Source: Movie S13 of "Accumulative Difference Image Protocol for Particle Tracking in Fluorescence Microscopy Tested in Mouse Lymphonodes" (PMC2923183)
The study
The authors write a particle-tracking program for noisy fluorescence images that assumes little about target shape or type of motion, and test it on nanoparticles in cells and on lymphocytes in lymph nodes.

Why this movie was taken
It is one of the lymphocyte test cases. Labelled natural killer or T cells (which one is not stated here) were injected into BalbC mice whose dendritic cells express GFP. About 24 h later lymph nodes were removed, kept at 37°C in oxygenated solution and imaged by two-photon microscopy, 50-200 µm deep. Each frame is a 2D projection of a volume (z step 5 µm). Grey levels are inverted: fluorescent cells are dark. The green line is added by the program, not fluorescence: it is the reconstructed path of one target, drawn whole in every frame, dark green for early times and light green for late. The last frame shows only this line. Single panel, 264 frames; volumes took 16-35 s each, but the exact interval is not given. The matching figure gives a field of 230 × 230 µm.

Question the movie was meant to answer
How does the tracked cell move over time, does it come near other cells, and does the drawn path follow a single cell throughout?

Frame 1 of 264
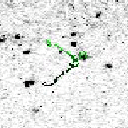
Transferred lymphocytes, either T or NK cells, are sharing an explanted lymph node with resident dendritic cells about a day after injection. In other lymph node work, T cells crawl by actin-driven amoeboid movement along the stromal network, often at around 10 µm/min. They alternate runs with turns and pauses as their receptors sample dendritic cells, and antigen recognition can slow or arrest them. NK cells also patrol nodes and can contact dendritic cells. Warm, oxygenated solution is meant to sustain this motility, and the movie asks whether one cell's wandering and encounters can be followed.

At this first moment, about ten labelled bodies lie scattered, mostly separated by tens of micrometres. Many are roughly 10 µm across, as expected for lymphocytes, but this single grey channel does not tell them from dendritic cells, and closeness in projection does not prove contact. No distinct cell body stands out at the early end of the path, though the near-black line could hide one; the nearest obvious cell lies some 15-25 µm away. The path predicts a run, a tangle around a labelled cell, perhaps a pause or encounter, then departure in a new direction. A switch between two cells would also fit, and no movement has been seen yet.

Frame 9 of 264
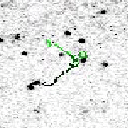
Several cells are crawling independently through the node: of two neighbours above the path's tangle, one moves about 11 µm one way while the other goes roughly 16 µm the opposite way. If frames are consecutive volumes, the faster averages about 3-8 µm/min, within the range reported for lymphocytes. Divergent headings argue against tissue drift and fit separate actin-driven crawling. Two cells on the far side hardly move; they could be dendritic cells or pausing lymphocytes.

The pair near the path's early end advances 8-9 µm toward it and resolves into two bodies, the leading one elongated and now about 5 µm short. One of them, probably the leader, is the likely target, so a cell hidden under the line at the start, as I suggested earlier, now looks less likely. The cell beside the tangle has shifted about 7 µm but remains nearby, well before any arrival, so both an encounter and a later identity switch remain possible.

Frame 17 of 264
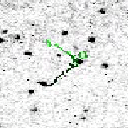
The leading cell of the early pair is now the strong candidate for the target: it crawls about 13 µm onto the start of the path, while its partner drops some 8 µm in another direction. Their separation argues against a stable conjugate and suggests two lymphocytes passing. The leader trails a thin extension behind its body, probably a uropod pulled along as actin pushes the front and myosin contracts the rear, though the overlaid line hides its front edge.

Beside the tangle, a different cell stretches, then shortens again as it shifts about 7 µm into the tangle, well before the target could get there. An encounter or an identity swap there remains open. The neighbour crawling away from it covers roughly 18 µm, alternating between long and compact shapes, which fits amoeboid extension and retraction, while the other upper cell slows to about 5 µm. The two far-side cells still barely move, again arguing against tissue drift.

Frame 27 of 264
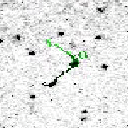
The candidate target is now clearly running: it advances about 16 µm and rounds the path's first bend, with the quickest stretch early in the interval. That averages roughly 3-6 µm/min if frames are consecutive volumes. Its thin rear extension is no longer distinct from the line, so the cell has either pulled in its uropod or hidden it. Its former partner moves another 9 µm on a diverging course, widening their gap to about 43 µm, which further supports two lymphocytes passing rather than a stable conjugate.

The cell at the tangle shifts about 9 µm further into it, toward the target's future route. Because it is itself crawling, it is probably a lymphocyte rather than an anchored dendritic cell, but it is still some 50 µm from the target. The two upper cells keep separating, by about 7 and 12 µm, while several others barely move, so the tissue remains stable. One small body near the far-left cells disappears, perhaps by moving out of the imaged depth.

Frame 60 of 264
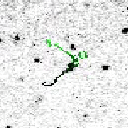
The likely target completes its approach and comes right beside the cell already at the tangle. It advances about 40 µm, averaging roughly 2-5 µm/min if frames are consecutive volumes. The run is uneven: the target moves a little, pauses as a compact body, then stretches along the route and speeds up. This fits a rear held in place, then renewed actin-driven extension and myosin contraction, though the mechanism is inferred.

The tangle cell also shifts about 7-10 µm toward the incoming path, so both cells help close the gap. Their bodies now merge in projection, which could mean membrane contact or simply overlap at different depths. This is the point where the tracker could swap identities, so which cell leaves matters.

A third cell, above the tangle, sharpens into view and first crawls about 17 µm away from it. It halts beside an upper cell, turns, and comes back nearly 20 µm toward the tangle, so a second arrival is likely. Both original upper cells and the target's former partner fade, probably changing depth. The cell to the right barely moves, arguing against tissue drift.

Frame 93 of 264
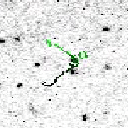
The close approach turns into a prolonged crowding of three cells rather than a quick pass. The incoming target and the resident cell stay merged early on. Meanwhile the cell crawling in from above fades but keeps going: it can be followed, in gaps of the overlay, through the tangle's upper part at about frames 68-72, and it joins the merged mass by about 76. The mass broadens, then resolves into only two bodies about 20 µm apart: one sits farther along the path, the other slips some 8 µm off its side. Three entering and two showing means that one has left the imaged depth or lies over or under another. The separation argues against one permanently bound cluster, though brief contact is possible. The body on the path is the one being tracked, but it could be the original target, the resident, the newcomer, or two of them superposed, so continuity of identity is unproven here.

Motility persists elsewhere: a cell near the field's edge crawls about 35 µm, faster in the second half, so the slow displacement at the tangle is probably local. The cell to the right barely moves but dims while others stay bright, suggesting it leaves the imaged depth rather than bleaching.

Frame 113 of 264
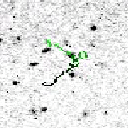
The crowded encounter now comes apart. The tracked body moves about 9 µm out of the tangle in the first half of the interval, then nearly stalls at the base of the path's outgoing arm. The other body drifts some 6 µm the opposite way, widening their separation from about 20 to 35 µm. Opposite headings make lasting attachment unlikely, but do not show which cell left on the path.

The tracked body averages only about 1-2 µm/min if frames are consecutive volumes. A cell toward the upper right travels roughly 23 µm fairly steadily over the same period, so tissue health is probably not limiting. The stall is more likely local: incomplete repolarisation, tight stromal packing or a contact not visible here.

Another cell comes into view beside the outgoing arm, probably from another depth, crawls about 13 µm toward its far end and elongates. It creates a second possible encounter or identity swap. A further newcomer, lower in the node, crawls about 18 µm.

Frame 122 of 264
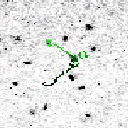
The tracked cell fails to leave the tangle: after holding briefly at the base of the outgoing arm it slips back about 7 µm, mostly around the middle of the interval. A short reversal like this fits a lymphocyte probing locally without settling on a stable leading edge, perhaps in a tight stromal gap or at an unlabelled contact, though the overlay partly hides its outline. Its former companion also shifts about 5 µm and elongates, leaving them roughly 35 µm apart, so they have not re-engaged.

The other cell beside the arm keeps crawling, covers about 12 µm and slides beneath the path's far end while the target is still some 50 µm away. An encounter or identity swap there is now more plausible.

Two cells flanking the arm and one below the tangle sharpen as they shift about 5-8 µm, probably entering the imaged depth. Another cell, well to the side, thins as it crawls about 11 µm away from the tangle, so the pause remains local.

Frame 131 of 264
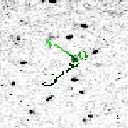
The tracked lymphocyte is still paused: its dark body stays within the tangle with no net shift I can separate from noise, so the earlier backward slip did not lead to a new run. Probably it has not stabilised a leading edge, or an unlabelled partner holds it, but the overlay hides any probing at its margin. Its former companion, still about 35 µm away, shifts only some 7 µm and changes from upright to flattened along a new axis, which fits reorienting.

The pause remains local. A cell in the lower node crawls about 16 µm fairly steadily, roughly 3-7 µm/min if frames are consecutive volumes, and ends elongated along its heading. The upper-right cell moves 9 µm in a different direction, arguing against drift.

At the path's far end, faint signal appears just outside the line, so the cell beneath it may be passing through and changing depth. The cell above the arm dims and recovers while shifting about 7 µm, also probably a depth change.

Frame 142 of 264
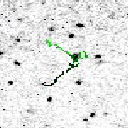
The tracked cell stirs again: after holding still early on, it shifts about 5-6 µm out of the tangle's centre, and its dark body shows more clearly later in the interval. It does not return to where it stalled at the base of the outgoing arm. It stops about 10 µm to the side of that place, between the arm's base and the side lobe, so the lymphocyte is probing in a new direction within a confined site rather than starting a sustained run. A stromal gap or an unlabelled contact could still hold it.

Its former companion shortens while moving about 9 µm away, widening the gap to nearly 50 µm and further weakening any case for lasting attachment. The cell on the other flank shifts about 10 µm, repeatedly changing shape.

At the arm's far end, a cell emerges, sharpens and then dims slightly, about 15 µm beyond its earlier faint signal. This supports passage past that point, making an encounter there less likely. A lower cell compacts with little net displacement, and another nearby disappears, probably in depth.

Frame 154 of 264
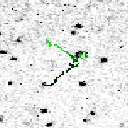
The tracked lymphocyte ends its local probing by pushing into the path's side lobe, away from the outgoing arm. Its body stays between the arm's base and the lobe for most of the interval. Then, in the last few frames, it stretches obliquely into the lobe while signal remains at the old site, and its far edge reaches about 13-15 µm from the old centre. Because front and rear are both still occupied, this fits actin-driven extension on a new side with the rear lagging rather than a shift of the whole cell, although the overlay hides part of it.

On that flank, a faint cell sharpens beside the one already there. The two signals merge into one compact body that moves about 12 µm away from the target, which could be contact, or overlap at different depths.

A lower cell crawls about 23 µm quite steadily, roughly 3-7 µm/min if frames are consecutive volumes, so the target's slowness remains local. The cell that passed the arm's far end fades out, further lowering the chance of an encounter with it there. Of the two upper cells, one closes from about 24 to 16 µm.

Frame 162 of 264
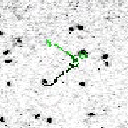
The tracked lymphocyte now brings the rest of its body into the side lobe. Dark signal on the side nearest the arm's base persists at first, then clears about midway while the body gathers along the lobe's upper edge, some 10 µm from its old centre. That order favours a stretched cell whose rear let go, probably by myosin contraction, over an abrupt whole-cell shift, although the overlay still masks its lower margin. The cell then stays compact there, so this is a short step rather than a run.

On the nearby flank, the merged body lengthens, then separates into two about 13 µm apart. This supports a brief pass or overlap in depth rather than stable attachment; neither body reaches the target. The two upper cells slide around each other and end about 16 µm apart again, without a clear contact. A lower cell crawls about 15 µm, so motility continues. A faint cell appears at the path's early end, far from the target and therefore not part of its track.

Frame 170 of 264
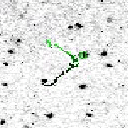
The tracked lymphocyte is settling into the side lobe rather than travelling through it. Its dark body moves only about 5 µm, gradually, from the lobe's upper edge into its middle and far side, and stays compact throughout. This fits weak local probing without a lasting leading edge, although the overlay hides fine protrusions. Confinement by stroma or an unlabelled contact remains a guess.

The two cells on the nearby flank keep parting, from about 13 to 23 µm, as one moves 6 µm and the other sharpens, lengthens and moves 5 µm the opposite way. Their earlier merging was therefore brief contact or overlap in depth, and neither approaches the target. The upper pair shifts about 4-5 µm together and stays roughly 15 µm apart, so they could be loosely associated or simply moving in parallel.

Two cells on the far-left side each move about 7 µm in diverging directions, again arguing against drift. A lower cell vanishes midway, probably in depth, while the cell at the path's early end sharpens.

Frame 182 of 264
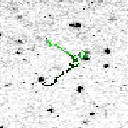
The tracked lymphocyte is still probing inside the side lobe instead of leaving it. Its body shifts roughly 6-8 µm toward the lobe's lower far edge, mostly in the first half of the interval, then lingers there while its visible margin changes. That averages only about 1-2 µm/min if frames are consecutive volumes. Small actin-driven protrusions without a stable leading edge would fit, although the overlay hides much of the cell and no partner is visible.

The upper pair closes from about 14 to 10 µm. The two bodies briefly merge late on, then just resolve again, which strengthens the case for an association, but overlap in depth remains possible.

On the nearby flank, the two cells move about 6-8 µm in opposing directions, and one repeatedly changes shape. Toward the far left, a cell crawls about 13 µm, so motility persists. Several cells low or left in the node fade, probably by changing depth, since others stay dark.

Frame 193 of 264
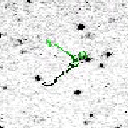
The single body tracked in the side lobe is turning into two. It first shifts to the lobe's lower far corner as a rather pale, compact cell. Then, over the last few frames, signal appears on both sides of the corner and firms into two touching lumps about 12 µm apart, one along the lobe's lower edge and one beyond the corner. The labelled area rises to about that of two neighbouring lymphocytes, so a second cell emerging from another depth, or from beneath the first, explains this better than one cell stretching. A very elongated cell is not excluded yet, and nothing seen here identifies a division. The identity question therefore reopens.

The lower flank cell flattens, crawls about 8 µm toward the lobe and rounds up, narrowing its gap to the outer lump from about 38 to 26 µm. That weakens my earlier statement that neither flank cell approaches the target.

The upper pair becomes one compact body as its thin side shortens and disappears. Full overlap, loss of one cell in depth, or a retracting uropod on a single cell could each explain this, so a lasting association is unproven. Cells below the tangle and at the path's early end each move about 7 µm, so motility continues.

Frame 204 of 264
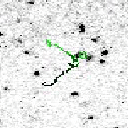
The crowding at the side lobe now resolves into two separating lymphocytes. The body beyond the lobe's far corner stays almost in place, blurs midway and then partly firms up. Meanwhile, the other crosses the lobe toward the arm's base. They end about 20 µm apart as two compact bodies with a clear gap, so one stretched cell no longer fits. The body nearing the arm best fits the coming path, probably repolarising toward its exit, but either could be the cell that entered the lobe, so identity is again uncertain. The far body's dimming probably reflects a change in depth, since neighbours stay dark.

The two flank cells each move about 5-8 µm and close from about 24 to 16 µm, without reaching the far body. The upper compact body lengthens and begins to show two lobes, as if it still holds both members of the earlier pair. Below it, a separate faint cell sharpens and crawls about 13 µm away.

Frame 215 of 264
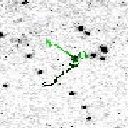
The two lymphocytes at the side lobe keep moving apart. One gradually shifts about 8 µm to the arm's base while dark signal clears from the lobe. The other stays close at first, then late in the interval sharpens and moves about 7-9 µm away, widening their gap from roughly 20 to 33 µm. The cell at the arm's base fits the coming track and is probably repolarising, but has not started its run, and which cell originally entered the lobe remains unresolved.

The upper compact body splits early into two cells, about 15 µm apart by the end: the pair had overlapped or touched, and they part again. The separate faint cell below them crawls roughly 15-20 µm toward the upper flank cell, dimming on the way, and their signals merge into one larger body. This could be contact or overlap in depth. Another cell appears low in the node, probably entering the imaged depth.

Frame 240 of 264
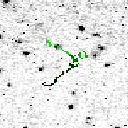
The tracked lymphocyte finally repolarises and leaves the tangle, so its long local probing gives way to a sustained run along the outgoing arm. It covers about 38 µm, fairly steadily, averaging roughly 3-6 µm/min if frames are consecutive volumes, much like the first run. Keeping one heading fits a stabilised actin-rich front with myosin pulling the rear. Release from a contact or tight stromal gap remains a guess. No other labelled body comes near it on the arm, so this stretch follows one cell, although earlier crowding leaves its link to the original target unproven.

The other lobe cell stays behind, then blurs and dims, probably in depth. Beside it, the lower flank cell briefly stretches closer, then turns and crawls about 15 µm away. The merged upper flank body shrinks without a second cell emerging, so one may have left the imaged depth. The upper pair parts from about 15 to 29 µm, further weakening lasting attachment. A lower cell stretches during a 24 µm run, then rounds up and pauses.

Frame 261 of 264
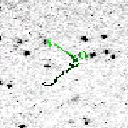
The tracked lymphocyte ends its outgoing run and slows into local movement around the path's final lobe. It covers about 11-13 µm in the first third of the interval, roughly 3-7 µm/min if frames are consecutive volumes, then only about 12 µm in the remaining two thirds, roughly half the pace, bending around the lobe to its outer edge. This resembles the run-then-slow pattern seen earlier, probably as the leading edge loses stability. No labelled partner lies within about 35 µm, so a visible encounter does not explain the slowing. The path's final arm therefore follows one cell, but its link to the original target through the tangle stays unproven.

The other lobe cell sharpens again almost in place, which supports a change in depth rather than bleaching. The two flank cells crawl about 12 and 18 µm, closing from about 33 to 15 µm without visible contact. The upper pair both move and part to about 35 µm, so motility persists to the end.

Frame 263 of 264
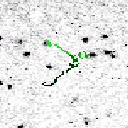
The lymphocyte at the arm's far end is still barely travelling in this last view of the cells: its visible part shifts only about 3 µm in two frames, too little to count as a new run. The clearest activity is in the flank pair. The upper flank cell lengthens toward its neighbour and ends with a thin extension just above it, narrowing their gap from about 15 to 12 µm. This fits actin-driven protrusion, and their edges now nearly touch, but overlap in depth could look the same.

The tracker's target ends here, on the cell that ran up the arm: the latest-coded part of the line is the small lobe where this cell now sits, more than 80 µm from the body left behind at the side lobe. That body hardly moves either, so the two cells that parted there finish far apart, and neither rejoins the other.

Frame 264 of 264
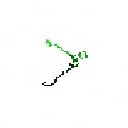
The cells have not changed here: this closing frame shows only the reconstructed path, so the vanished lymphocytes tell us nothing about death, departure or bleaching. The path summarises a run of about 65 µm into the crowded site, prolonged local wandering with a side step of roughly 15 µm, then an exit of about 50 µm on a new heading. That alternation fits a lymphocyte losing and regaining a stable actin-rich front, though what held it in the tangle is unknown.

The shading runs in the order the cells were seen to move: the incoming leg is earliest, then the tangle, the side lobe's outline, and last the outgoing arm and its end. The lobe's pale filling is bleed from the line and carries no time. The line therefore stays with one labelled body at each moment, but agreement in time does not show that it is the same cell. A companion path from this recording (S12) starts on the resident cell, shares this tangle and side lobe, and leaves with the other lobe cell. The shared middle stretch has been assigned to two different lymphocytes, so identity through the crowding stays open.

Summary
Transferred lymphocytes crawl through an explanted lymph node, alternating runs with local pauses. Other work attributes this to actin-driven advance and myosin-driven rear contraction, guided by stromal and dendritic cells [PMC4865483]. Neither the molecules nor the stroma is visible here.

The likely target joins the path by frame 17, trailing a thin, probable uropod. It runs about 55-60 µm to a resident cell by frame 60, at a few µm/min if frames are consecutive volumes. Their bodies merge, a third cell crawls in from above by about 76, and only two bodies come out by 93. From about frame 93 to 215 the tracked body mostly probes locally: it stalls and slips back (113-122), shifts sideways (142), stretches into a side lobe (154-162) and lingers there until it resolves into two bodies that separate (193-215). One then runs about 40 µm on a new heading by frame 240 and slows at the path's end by 261. Neighbours keep crawling in diverging directions. The tissue itself creeps only about 10 µm over the whole movie, too little to explain the runs.

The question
The movie answers partly. Movement is clear: a run in (frames 17-60), prolonged slow wandering (93-215), a run out (215-240), then slowing (261). The target clearly comes near other cells: bodies merge at 60-83, separate from 84 to 113, and two again lie at the side lobe from 193 to 215. Merging in projection could be contact or overlap at different depths.

Single-cell continuity is not established. Each run follows one isolated body, and the path's shading matches the observed order to its end on the outgoing arm. But three cells enter the crowd at 60-93, and one body becomes two at 193-204. The companion path of the same recording (S12) starts on the resident cell, shares the middle stretch to about frame 180, then leaves with the other lobe cell. So the program draws one middle path for two arrivals and two departures; its authors call S12's connections only indicative.

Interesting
1. The tracked body slows for over 100 frames after meeting other cells, while neighbours crawl 15-35 µm. If frames are consecutive volumes this lasts roughly half an hour to over an hour. Contacts between NK and dendritic cells of more than half an hour occur in inflamed nodes [PMC5009809], but a stromal trap would look the same here. The slowing is fairly certain if the track is one cell; the cause is unknown. Separate dendritic cell and stromal channels, plus a calcium reporter for antigen signalling, would test this.

2. Bodies repeatedly merge and part: the upper pair (182-215), flank cells (154-170), and perhaps the tracked body itself. Three cells enter the tangle, two bodies leave, and the tracked one later splits in two, so two lymphocytes may have been superposed for about 100 frames; a late arrival from another depth is equally possible. Separation is clear, contact uncertain. Finer z-steps and differently labelled lymphocytes would distinguish contact from overlap; comparing pairing rates with randomised tracks would test attraction.

3. One far-left body, followed throughout, shifts only about 10 µm (frames 1-263), about as much as the tissue background drifts. It is therefore essentially fixed: a dendritic cell or an arrested lymphocyte. Its immobility is fairly certain, its identity is not. Separating GFP from the lymphocyte dye would identify it, and blocking antigen recognition could test arrest if it is a T cell.

